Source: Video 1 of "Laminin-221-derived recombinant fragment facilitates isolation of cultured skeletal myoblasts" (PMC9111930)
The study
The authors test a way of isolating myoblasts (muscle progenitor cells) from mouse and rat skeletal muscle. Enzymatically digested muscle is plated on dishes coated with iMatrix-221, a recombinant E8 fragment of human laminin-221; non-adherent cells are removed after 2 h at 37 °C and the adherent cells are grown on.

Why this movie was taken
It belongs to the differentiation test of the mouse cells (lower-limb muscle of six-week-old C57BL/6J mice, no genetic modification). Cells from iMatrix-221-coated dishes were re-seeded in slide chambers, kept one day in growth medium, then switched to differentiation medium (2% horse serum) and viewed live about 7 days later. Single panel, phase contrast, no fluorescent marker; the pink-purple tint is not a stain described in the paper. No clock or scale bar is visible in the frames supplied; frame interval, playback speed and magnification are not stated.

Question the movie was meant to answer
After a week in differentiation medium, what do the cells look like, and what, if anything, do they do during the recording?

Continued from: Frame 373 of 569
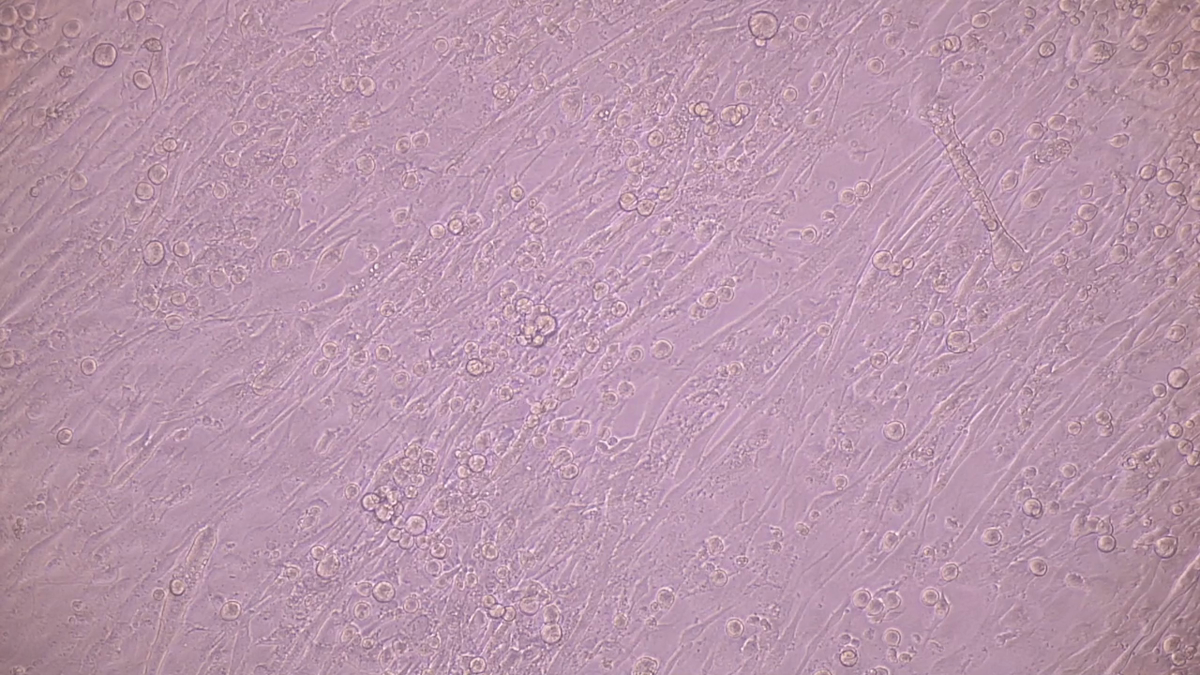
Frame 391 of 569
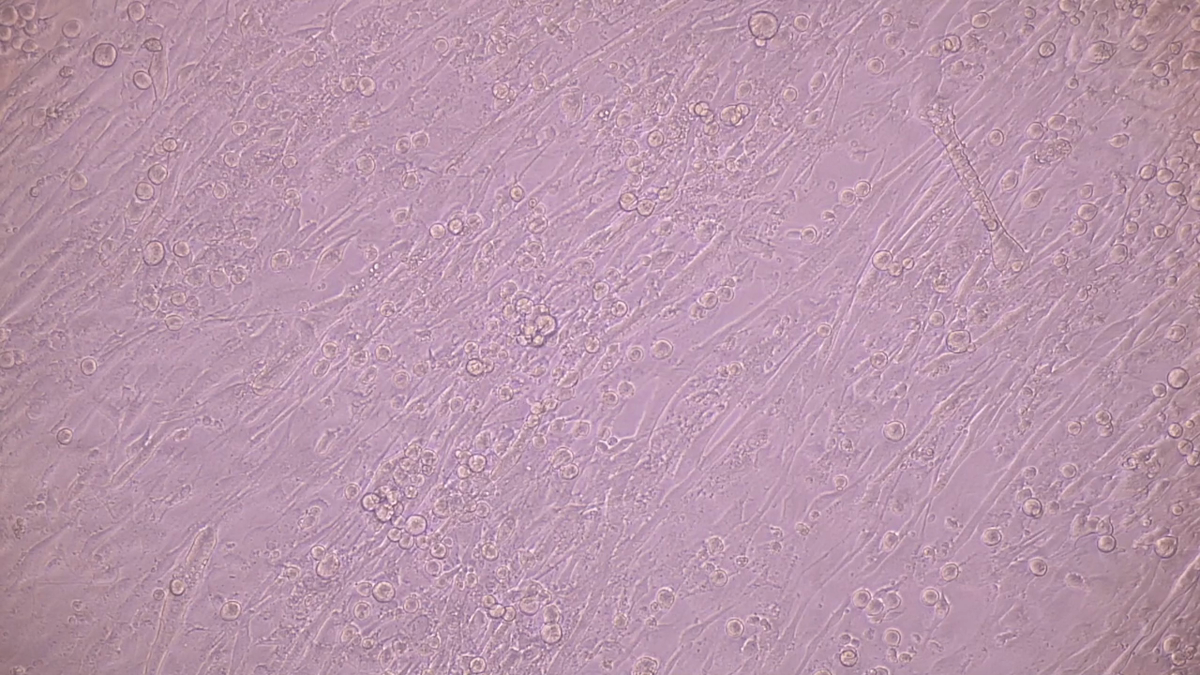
The large contractile units rest during this stretch. The axis tube has not fired since frame 357, the tube at the field margin gives no second twitch, and the unit past the central cluster stays silent. The rounded cells on them lie at their resting places, and the thick tube-like cell holds both ends.

Small, local activity continues. A thin, curved process near the central clusters, leading to a small rounded cell, flicks sideways by a barely resolvable amount near frames 381, 385 and 389 and returns each time. A few slender cells elsewhere jerk just as slightly. Such a process has little stiffness, so it may be a very thin myotube twitching weakly, or it may be tugged by a cell out of sight; the movie does not separate these. The slender spindle-shaped cells nearby keep their shape and could be unfused myoblasts or fibroblasts, which would not twitch.

Because the axis tube has contracted many times, its stillness now means a pause in firing and not an inability to contract.

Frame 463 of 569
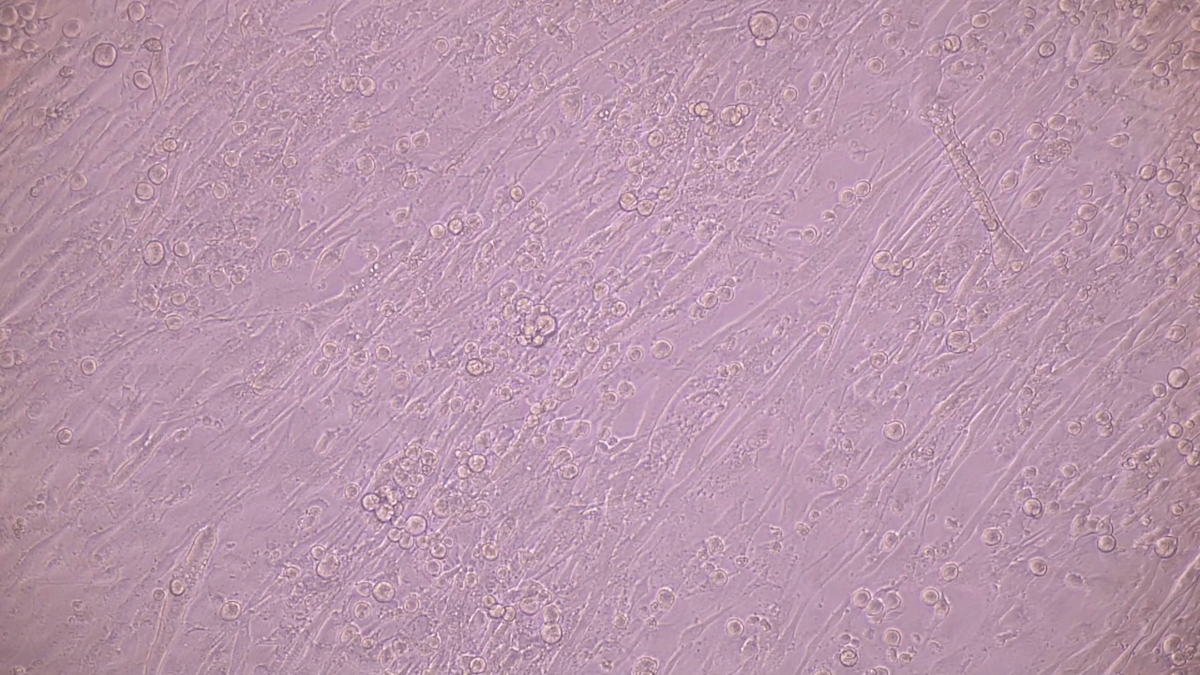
The long, parallel cells below the thick tube-like cell now show that at least one of them is a myotube: near frames 411–413 one contracts along much of its length, with its clearest movement at one point, and then relaxes. It takes about three frames to reach its peak, slower than the axis tube, which fits a weaker or less mature tube, or one that is better anchored. Nuclei and striations are still unresolved, so fusion is inferred from the long unbroken twitching tube.

The axis tube stays silent until about frame 459, ending a pause of 102 frames, its longest so far, and then twitches with the same strength as before. The row of rounded cells is carried by the usual distance. The pause was therefore probably a gap in spontaneous depolarisation and not fatigue, loss of calcium stores or detachment, which should have weakened the next twitch. The thick tube-like cell keeps its length, its broad lower end stays attached, and the wider layer shows no lasting displacement.

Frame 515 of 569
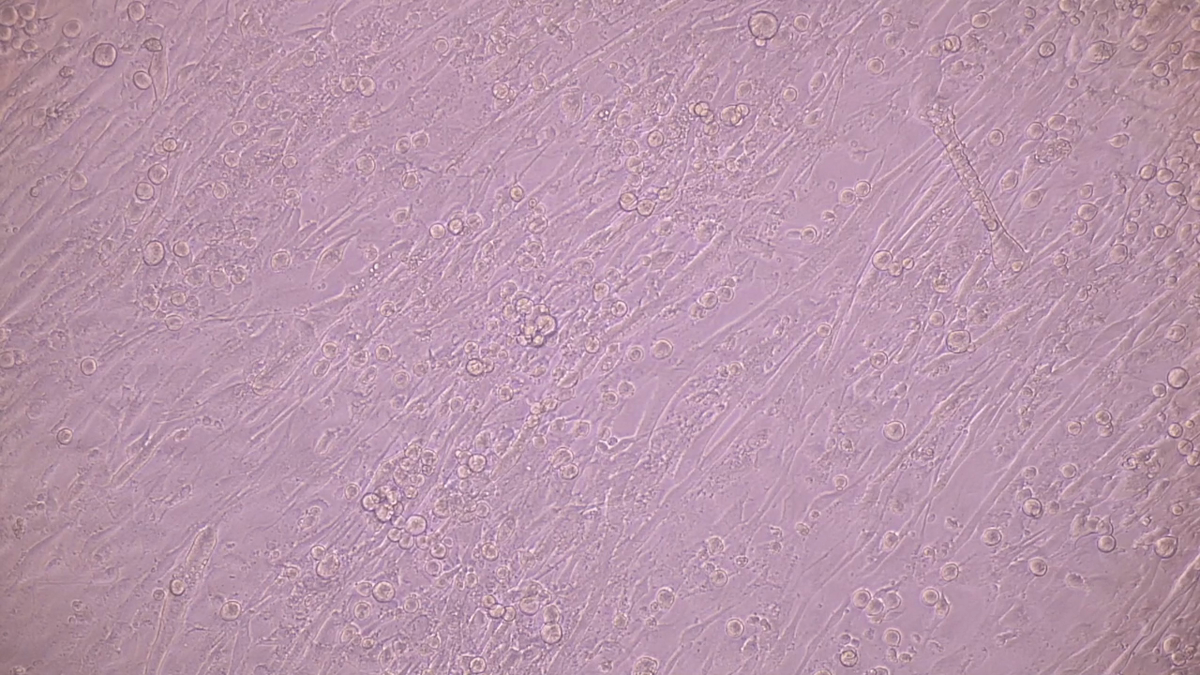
The axis tube twitches near frames 482 and 509, again carrying the row of small rounded cells toward the outlying clusters and back. Slender cells across the field move weakly near frames 469 and 481. The edge group and the unit past the central cluster do not resume clear twitching.

The thick tube-like cell takes no part. It keeps its length, its broad lower end and the slender process beside that end, its coarse granules hold their places, and its surface does not bleb. Among neighbours that twitch, this stillness tells us more than it would in a silent culture: either the cell is not being excited or it cannot respond. It may be a resting myotube, but its coarse granules and its position across the common axis would also fit a degenerating cell or a surviving fibre fragment.

The axis tube's twitches remain brief and fully reversed, so its adhesion and its calcium clearance are still keeping up with repeated activity.

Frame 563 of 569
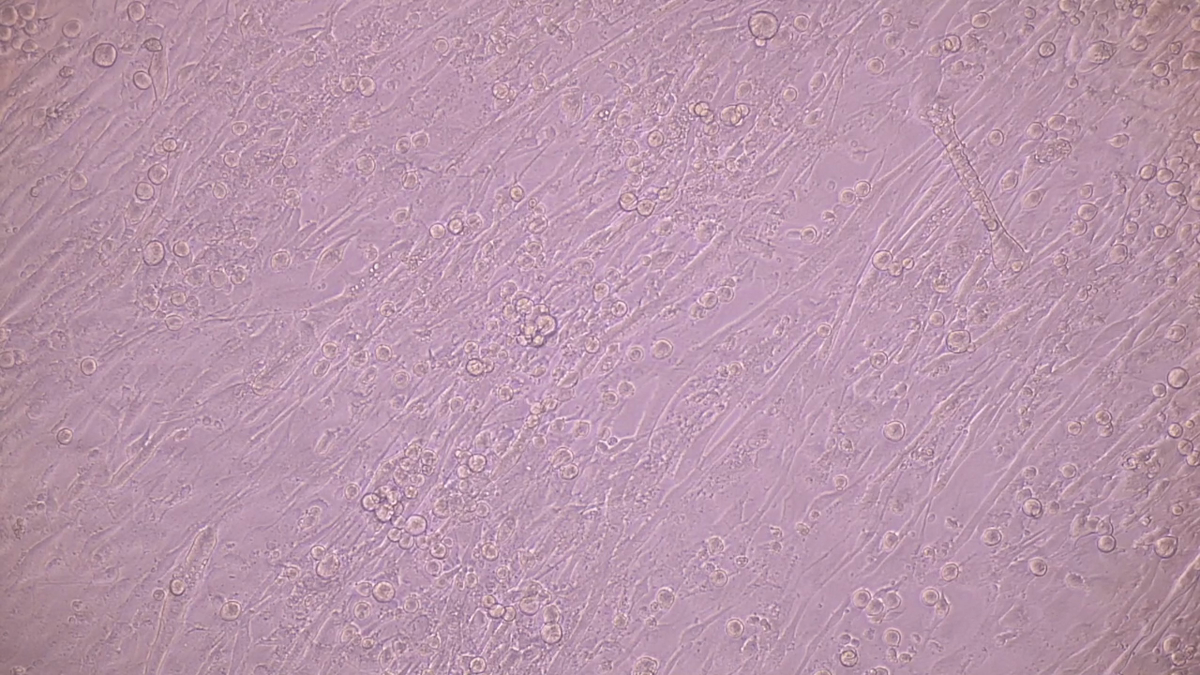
The culture ends the record still active. The axis tube twitches near frames 536 and 554, and the slender cells beside the thick tube-like cell twitch weakly near frame 524. The row of small rounded cells below the central cluster moves along the axis of the tube beneath it and returns, so it is being carried by a contracting myotube. The open gap among the elongated cells keeps its resting outline, and the tube-like cell stays still.

The late twitches are as large and as fast as the first ones, so repeated contraction has neither exhausted this tube nor loosened its ends. At its middle the tube shortens by a few percent, while the displacement fades to almost nothing at both ends, as expected of a muscle cell held at its ends and stretching its own outer parts. Movement proves contraction in these tubes; it does not show how many nuclei they hold or what triggers them. Myosin heavy chain and nuclear staining would test fusion, and calcium imaging with a sodium-channel blocker would test the trigger.

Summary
In low-serum medium, muscle progenitors generally leave the cell cycle, align and fuse into myotubes, which build sarcomeres and the calcium-release system that turns a membrane depolarisation into a twitch. After about a week, this culture is a dense layer of long, largely parallel cells with many rounded cells on or among them. One thick, granular, tube-like cell crosses the common axis.

Several of the elongated cells twitch spontaneously. A long axis tube under the row of small rounded cells below the central cluster twitches 23 times, from frame 9 to frame 554, at gaps of 9 to 39 frames with one pause of 102 (357 to 459). A group at the field edge twitches 11 times and stops after frame 144. A unit overlapping the axis tube and running past the central cluster twitches 7 times, from frame 207 to 295. Two other tubes on the far side of the field each give one twitch, near frames 360 and 412, and slender cells elsewhere move weakly. The strong twitches start within one or two frames and are largely reversed a few frames later. Most of the layer and the thick tube-like cell stay still, and nothing migrates, fuses or pulls free. The frame interval is not stated; at ordinary video speed the record would last about 19 s.

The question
The movie answers this. The cells look like aligned, adherent, differentiated muscle, and some of them contract. The axis tube's two halves converge by a few percent at its middle while its ends hardly move, which is active shortening of an anchored cell and not drift. The contractions are local and reversible, and the units keep their own timing.

Working sarcomeres and excitation–contraction coupling are therefore strongly implied in these cells, but nuclei, striations, voltage and calcium are not shown. Spontaneous action potentials are the probable trigger, as in contracting rat myotubes grown without neurons (PMC5095645). The movie does not give the fraction of cells that can contract, because a still cell may only be resting, and it contains no comparison with another coating.

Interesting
First, neighbouring units fire separately and in bouts. No axis-tube twitch falls within two frames of an edge-group twitch, yet a small patch between them often moves one or two frames after the edge group. That patch could be pulled, electrically coupled or coincident; confidence is low. Calcium imaging with a gap-junction blocker and a myosin inhibitor would separate these.

Second, the row of small rounded cells is pulled one way by the axis tube and, less far, the other way by the overlapping unit. The opposite pulls are clear. Whether they come from two myotubes or two branches of one is not; membrane labelling or dye injection would show it.

Third, the thick granular cell stays still while slender cells beside it twitch. It may be a resting myotube, a surviving fibre fragment or a dying cell. Viability dye, myosin heavy chain staining and electrical stimulation would distinguish these. The axis tube's twitch after its long pause is as strong as before, which suggests that firing paused while the contractile machinery stayed ready.

